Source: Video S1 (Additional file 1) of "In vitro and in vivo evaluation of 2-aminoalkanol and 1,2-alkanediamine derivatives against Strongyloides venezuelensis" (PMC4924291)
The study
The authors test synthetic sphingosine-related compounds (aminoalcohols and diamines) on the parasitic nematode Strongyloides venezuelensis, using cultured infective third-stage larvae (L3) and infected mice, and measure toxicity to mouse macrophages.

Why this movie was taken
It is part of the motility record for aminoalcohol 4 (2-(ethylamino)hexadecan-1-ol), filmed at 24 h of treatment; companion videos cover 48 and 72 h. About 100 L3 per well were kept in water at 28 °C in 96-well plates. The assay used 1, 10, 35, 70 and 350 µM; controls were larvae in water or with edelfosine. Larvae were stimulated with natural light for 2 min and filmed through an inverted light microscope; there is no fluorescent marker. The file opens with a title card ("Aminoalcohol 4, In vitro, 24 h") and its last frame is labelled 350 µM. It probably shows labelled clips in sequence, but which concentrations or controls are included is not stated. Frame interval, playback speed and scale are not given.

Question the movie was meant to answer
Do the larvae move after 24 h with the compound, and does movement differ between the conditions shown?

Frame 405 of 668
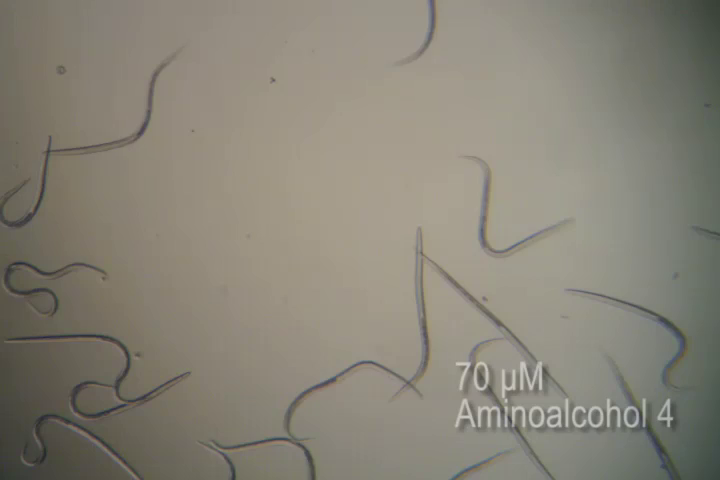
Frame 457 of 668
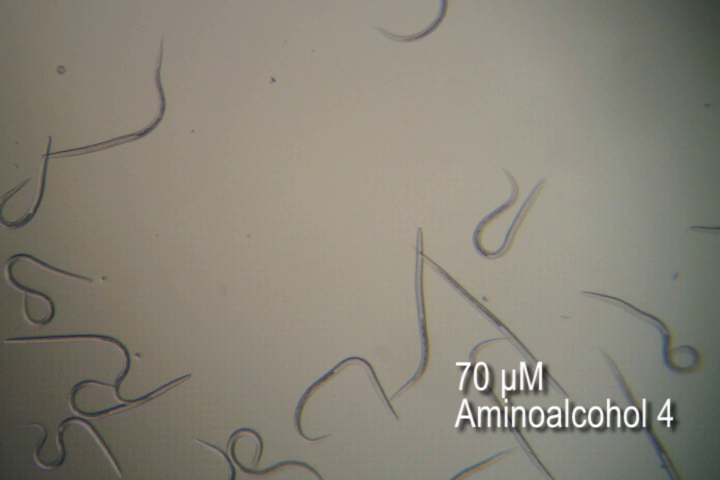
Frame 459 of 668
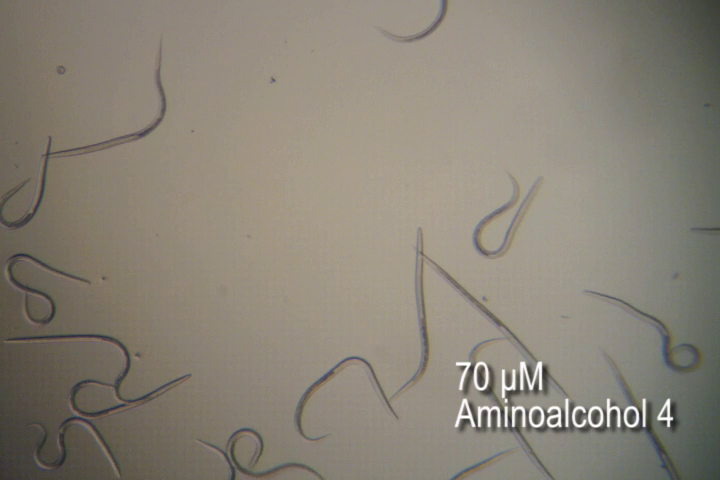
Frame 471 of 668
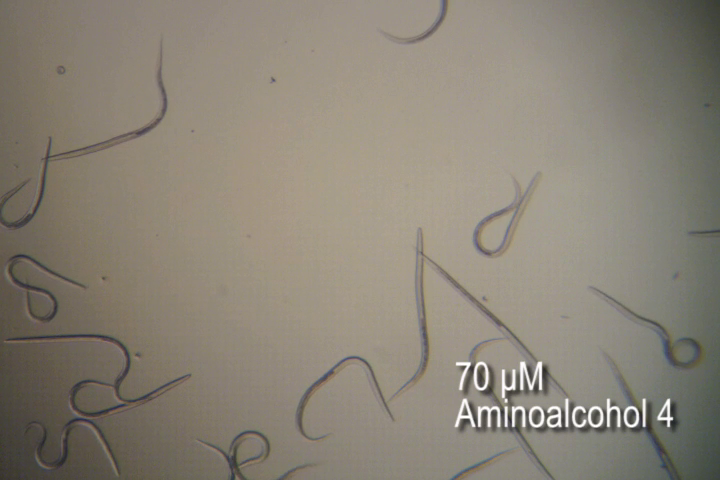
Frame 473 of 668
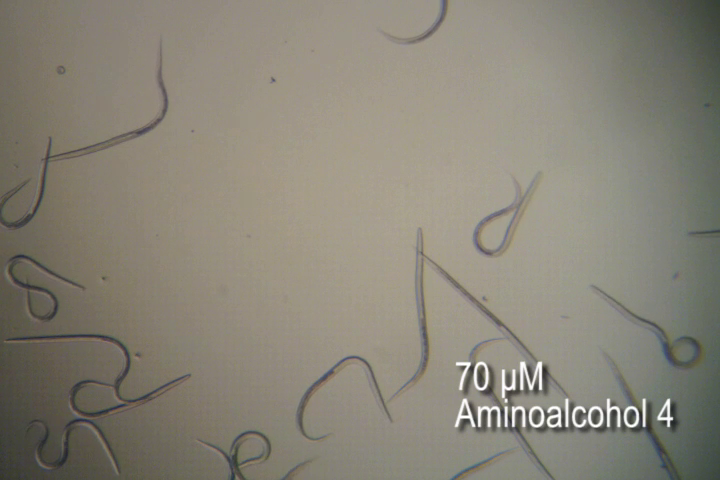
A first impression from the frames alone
At 70 µM bending slows but stays deep, and several larvae drift toward tighter curls. Seen: the left-edge larva goes from S to figure of eight, a hook becomes a ring, an arch closes to an oval, and an L folds to a teardrop. Each change is smooth and lasts many tens of frames. The teardrop later reopens and a loop at the bottom edge unwinds, so the trend is not universal. Inference: slowing with preserved or large amplitude fits slow rhythm generation, slow relaxation or a bias toward contraction better than simple muscle weakness, which should also make bends shallow. Several larvae curling in the same period could also reflect a shared response to the light.

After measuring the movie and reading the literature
Drugged worm larvae bend slowly but still deeply
In one filmed field, threadworm larvae kept for a day in 70 µM of the test compound changed shape much more slowly than untreated ones, yet the five that were traced kept deep bends; a general drift toward tighter curls was not established.

Two tests that the drift claim needs were not run: winding and unwinding counts on traced control larvae, and measurements at a known scale and frame rate. A third, a regression for travelling bends, did not separate moving larvae from a still one.

What is seen is loss of movement. Untreated larvae thrash, changing shape within a few frames. In the 70 µM clip each change takes tens of frames. Image self-correlation at 8 frames rises with dose: 0.15 untreated, 0.65 at 35 µM, 0.93 at 70 µM, 0.99 at 350 µM. This mixes slower larvae with more still ones, and rests on one field per dose. Other compounds also raise it at 70 µM, less strongly, and the untreated value itself reaches 0.41 at 72 h.

The moving larvae keep deep bends. In 5 of 5 traced larvae, peak curvature times length ends at 11.8 or more; it clearly rises in one, is flat in two and falls in two, by 30% in one. The still control stays at 17.6. About four untreated bends read by eye look broader, but scale is unknown and the treated larvae were chosen for being bent. This argues against plain weakness with shallow bends.

A drift toward tighter curls is not established. All five end nominally more closed, which favours the first reader, but only two by more than a tenth of body length, and four were picked because they curled. Whole-body curvature rises in three, is flat in one and falls in one. The U-shaped larva reopens and the bottom loop unwinds. At 35 µM a spiral and a ring open while another larva forms a ring.

Bends shift along the body in two larvae, the ring and the bottom-left one, and provisionally in a third; the control does not shift. That accounts for the ring, but not for the arch, which closes as a standing fold. So I do not attribute the curling to one process.

My reading is slowing on the way to stillness with bend depth spared (about 70%). Settling on the well floor may contribute, and a contraction bias is not excluded. Rhythm, muscle and energy supply are untested.

The paper reports dose- and time-dependent inhibition; neither figure shows larval movement, and I found no posture data. Slow movement before stillness is a standard motility grade (PMC11458022). What is left as new is small: spared bend depth in five larvae of one field.

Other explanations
1. Settling on the well floor with slow, tight, crawl-like bends (about 35% contributing; can coexist). For: treated larvae mostly in focus together, and bends look tighter than untreated. Against: does not by itself explain stillness at 350 µM. Contact not visible; untested.
2. Active bias toward contraction (about 15%). For: all 5 end nominally more closed, rms curvature rises in 3 of 5, D closes with rising curvature, a still larva holds tight bends. Against: peak curvature clearly rises in 1 of 5; B reopens, the bottom loop unwinds; at 35 µM a spiral and a ring open while another larva forms a ring (by eye); many still larvae at 48/72 h are straight.
3. Slow passive relaxation only (about 10%). Against: B closes then reopens; C forms a ring.
4. More still larvae rather than slower ones drives the image measures (about 20% of the size of the effect). For: those measures cannot separate the two. Against: the tracked moving larvae are themselves slow.
5. Playback, magnification or field choice (about 10%). For: undisclosed, one field per dose. Against: repeated frames occur in all moving clips.
6. Shared light response (about 5%): not testable here.
7. Weakness with shallow bends: disfavoured, 5 of 5 stay deep; E's fall is the exception in trend.

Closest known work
Nearest: PMC11458022 (opened, passages). S. ratti L3; motility grades run from fast through 'slower but continuous' and 'slow and discontinuous' to none, used there for commercial drugs; related aminoalcohols and diamines tested by migration. Same: slow movement is a recognised state before stillness. Left as new: only traced bend depth in slowed larvae, 5 larvae in 1 field. PMC4924291 (source, opened in part): dose/time loss of viability and motility; no posture found. PMC5613162 (opened, passages): C. elegans lacking sphingosine kinase thrash and bend less often; genetic, not this drug. PMC5931475 (abstract opening only): cholinergic drugs give spastic paralysis. PMC4919635 (abstract opening only): sphingosine kills plant nematodes.

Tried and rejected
Travelling waves as the general cause of curling: regression did not separate moving larvae from the still control; kept only as bend shift in 2 of 5, provisional in a third. Rising peak curvature as a sign of tightening: 1 of 5. My earlier count of three closers: dropped, since A (0.06) closes no more than E (0.06); only C and D exceed 0.1. 'At least fourfold slowing': dropped, the spectral period is limited by clip length and mixes in still larvae. 'More larvae unwind than wind at 35 µM': dropped, not counted. 'Other compounds still swing fast': narrowed, their correlation is also above control. Forward tracking of B, D and the bottom loop failed; B and D redone backward. Reused 24 h controls not counted as replicates. Literature searches for coiling or bend kinematics in drugged Strongyloides L3 found no direct match.

